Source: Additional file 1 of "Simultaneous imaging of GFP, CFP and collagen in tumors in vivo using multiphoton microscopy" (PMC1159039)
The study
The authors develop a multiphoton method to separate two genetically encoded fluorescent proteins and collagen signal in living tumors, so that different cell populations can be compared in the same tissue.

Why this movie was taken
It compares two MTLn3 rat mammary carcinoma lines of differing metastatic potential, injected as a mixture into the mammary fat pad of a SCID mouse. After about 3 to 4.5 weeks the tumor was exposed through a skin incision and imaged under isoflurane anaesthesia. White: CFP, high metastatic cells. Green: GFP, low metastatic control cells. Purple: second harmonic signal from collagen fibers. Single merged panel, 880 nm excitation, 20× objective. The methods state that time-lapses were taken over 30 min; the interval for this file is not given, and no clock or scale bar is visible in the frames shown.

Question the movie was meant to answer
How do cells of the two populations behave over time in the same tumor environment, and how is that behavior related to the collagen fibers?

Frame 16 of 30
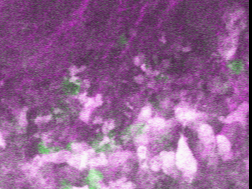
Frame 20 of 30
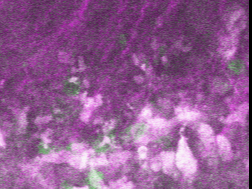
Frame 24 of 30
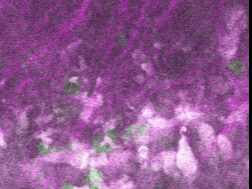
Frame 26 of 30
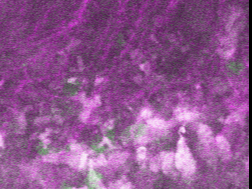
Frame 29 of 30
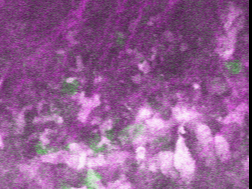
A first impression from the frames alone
A stationary tapered CFP cell gains a narrow process that becomes a lasting bulb in a dim space. Seen: the tip is smooth at first. A thin extension appears around frames 16-18, a small bulb is visible by about frame 19-20, and it brightens and persists on a narrow neck to frame 30 while the main body stays in place. Known: classic blebs usually retract within a minute or two, and carcinoma cells can push protrusions through narrow gaps or vessel walls. Inference: a bulb that lasts a third of the movie suggests cytoplasm passing a constriction, early intravasation-like entry or a stabilised protrusion more than a transient bleb. The dim space could be a vessel lumen, fluid or unlabelled host cells. A separate small cell arriving at the tip, or focal drift exposing an existing structure, remains possible.

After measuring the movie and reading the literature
Immobile tumour cell grows a lasting, necked bulb
In a living mouse tumour, one large cancer cell that stays in place appears to send a thin thread from its pointed tip into a dark gap, and the thread's end swells into a bulb that is still there, on a narrow neck, when the movie ends.

A mixed tumour is mostly packed, immobile cells with a few that crawl. The source paper counts the crawlers. This report concerns one immobile cell: a large, tapered CFP cell whose tip points into a dark arch-shaped space. It is one event on one of 19 bright stationary peaks, in one plane.

What cannot be tested here comes first: no z-stack, no bleaching, no vessel label. Continuity, flow and vessel entry therefore stay open.

The event itself is real. Early on, the space beyond the tip is dark. A thread appears around frames 14-17, bridges the space by frame 19, and its end swells. Background-corrected signal goes from -11 to about +76 to +81, the largest change in the field. The bulb grows from roughly 4 to 6 um, the body tip does not move, and a neck, offset sideways from the bulb, remains to the last frame.

Focus is the obvious artefact. The tissue does dim and recover, and the bulb anticorrelates with it (to -0.73), which a depth shift could cause. I therefore matched frames by their surrounding tissue with the bulb masked. The best early and late pairs (r about 0.935) still show no bulb early and a bright bulb late. That makes a whole-plane shift unlikely as the sole cause; a tilt limited to the tip remains possible.

Does the bulb belong to the cell? The thread's front moves outward from the body and the bulb enlarges in place. Three results pull the other way. A spur from the tissue above brightens at frames 15-16 and meets the bulb. Five other compact bright gains appear in the field. The bulb's colour matches the body only in its brighter pixels and at 100-120 grey levels matches a neighbour. A separate small cell or fragment keeps about 18%.

The first reader's interpretation is partly supported. A lasting protrusion fits better than a transient bleb, with no clear retraction in at least 11 frames, although growth levels off at the end. Passage through a constriction is inference. Intravasation has no support in this file.

All four figures were opened. Fig 4A appears to crop this cell out, and the text treats protrusions only generally. Neither other movie repeats the event. The nearest work, PMC4227649, reports small lasting protrusions on slow mammary carcinoma cells in vivo. Only the swelling end on a narrow neck, in one cell, is left as unusual.

Verdict: a genuine single example of a known kind of behaviour.

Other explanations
(a) A separate small CFP cell or fragment arriving at or touching the tip: about 18%. For: the upper spur at frames 15-16, five other compact gains, and low-intensity colour matching the neighbour. Against: the thread front moves from the body while the threshold front from above stays at rows 126-127, and the bulb grows rather than arriving full-sized.
(b) Focus change exposing an existing structure: about 7%. For: body and neighbours dim and recover together (r 0.77-0.96), and the bulb anticorrelates with them (-0.29 to -0.73), as a depth shift could produce. Against: the plane-matched pairs, and the bulb staying at +76 to +81 when the body recovered at frames 28-30. Limit: best match 0.936 is below adjacent-frame 0.94-0.96, and a tilt confined to the tip is not excluded.
(c) Transient bleb that retracts: about 3%; no clear retraction in at least 11 frames, although the signal slips from +81 to +76 at the end.
(d) Early intravasation: cannot be tested; a subset of the main explanation, 5% or less.
(e) Fragment pinching off: not seen; neck 32-44 to frame 30. Remaining few per cent: other.

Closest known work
Nearest: PMC4227649 (opened in passages). Slow mammary carcinoma cells (2-15 um/h) in live tumours carry small protrusions, commonly perpendicular to vessels and nearby collagen; it cites in vitro invadopodia as 1-3 um wide, 2-12 um long, lasting hours. Same: a near-immobile carcinoma cell with a lasting narrow process. Differs: markers and vessel labels there; passages I read do not describe an end swelling to about 6 um on a neck.
PMC8674234 (opened in passages): slow tumour cells with periodic invadopodial protrusions in vivo, some toward vessels. Differs: periodic, not one growing bulb.
PMC4328143 (opened in passages): stable-bleb cells, pear-shaped with a large spherical front. Differs: zebrafish progenitors, whole-cell shape.
PMC3989058 (opened in passages): bleb review; stabilised blebs known.
PMC1159039 (source, opened in full): protrusions of other cells.
PMC4484459 (abstract only): 1-10 um vesicles shed from blebs; no shedding seen here.
Left as new: only the order thread, gap bridged, terminal swelling, in one cell in vivo.

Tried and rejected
Drift: rejected after registration. Shared focus or brightness change as sole cause: rejected by plane-matched pairs; local tilt not excluded. Repeated frames: none. Neck as bulb spill: rejected, the ridge is offset sideways. Growth down from above as the main event: not favoured, but the spur is real. Colour as proof of identity: withdrawn, mixed below 140 grey levels. Body shrinkage as the bulb fills: not testable at 4% of body signal. First blob segmentation merged with upper tissue in several frames and was replaced. Searches for intravasation bulges, shed fragments and stable blebs found no matching in vivo time course.

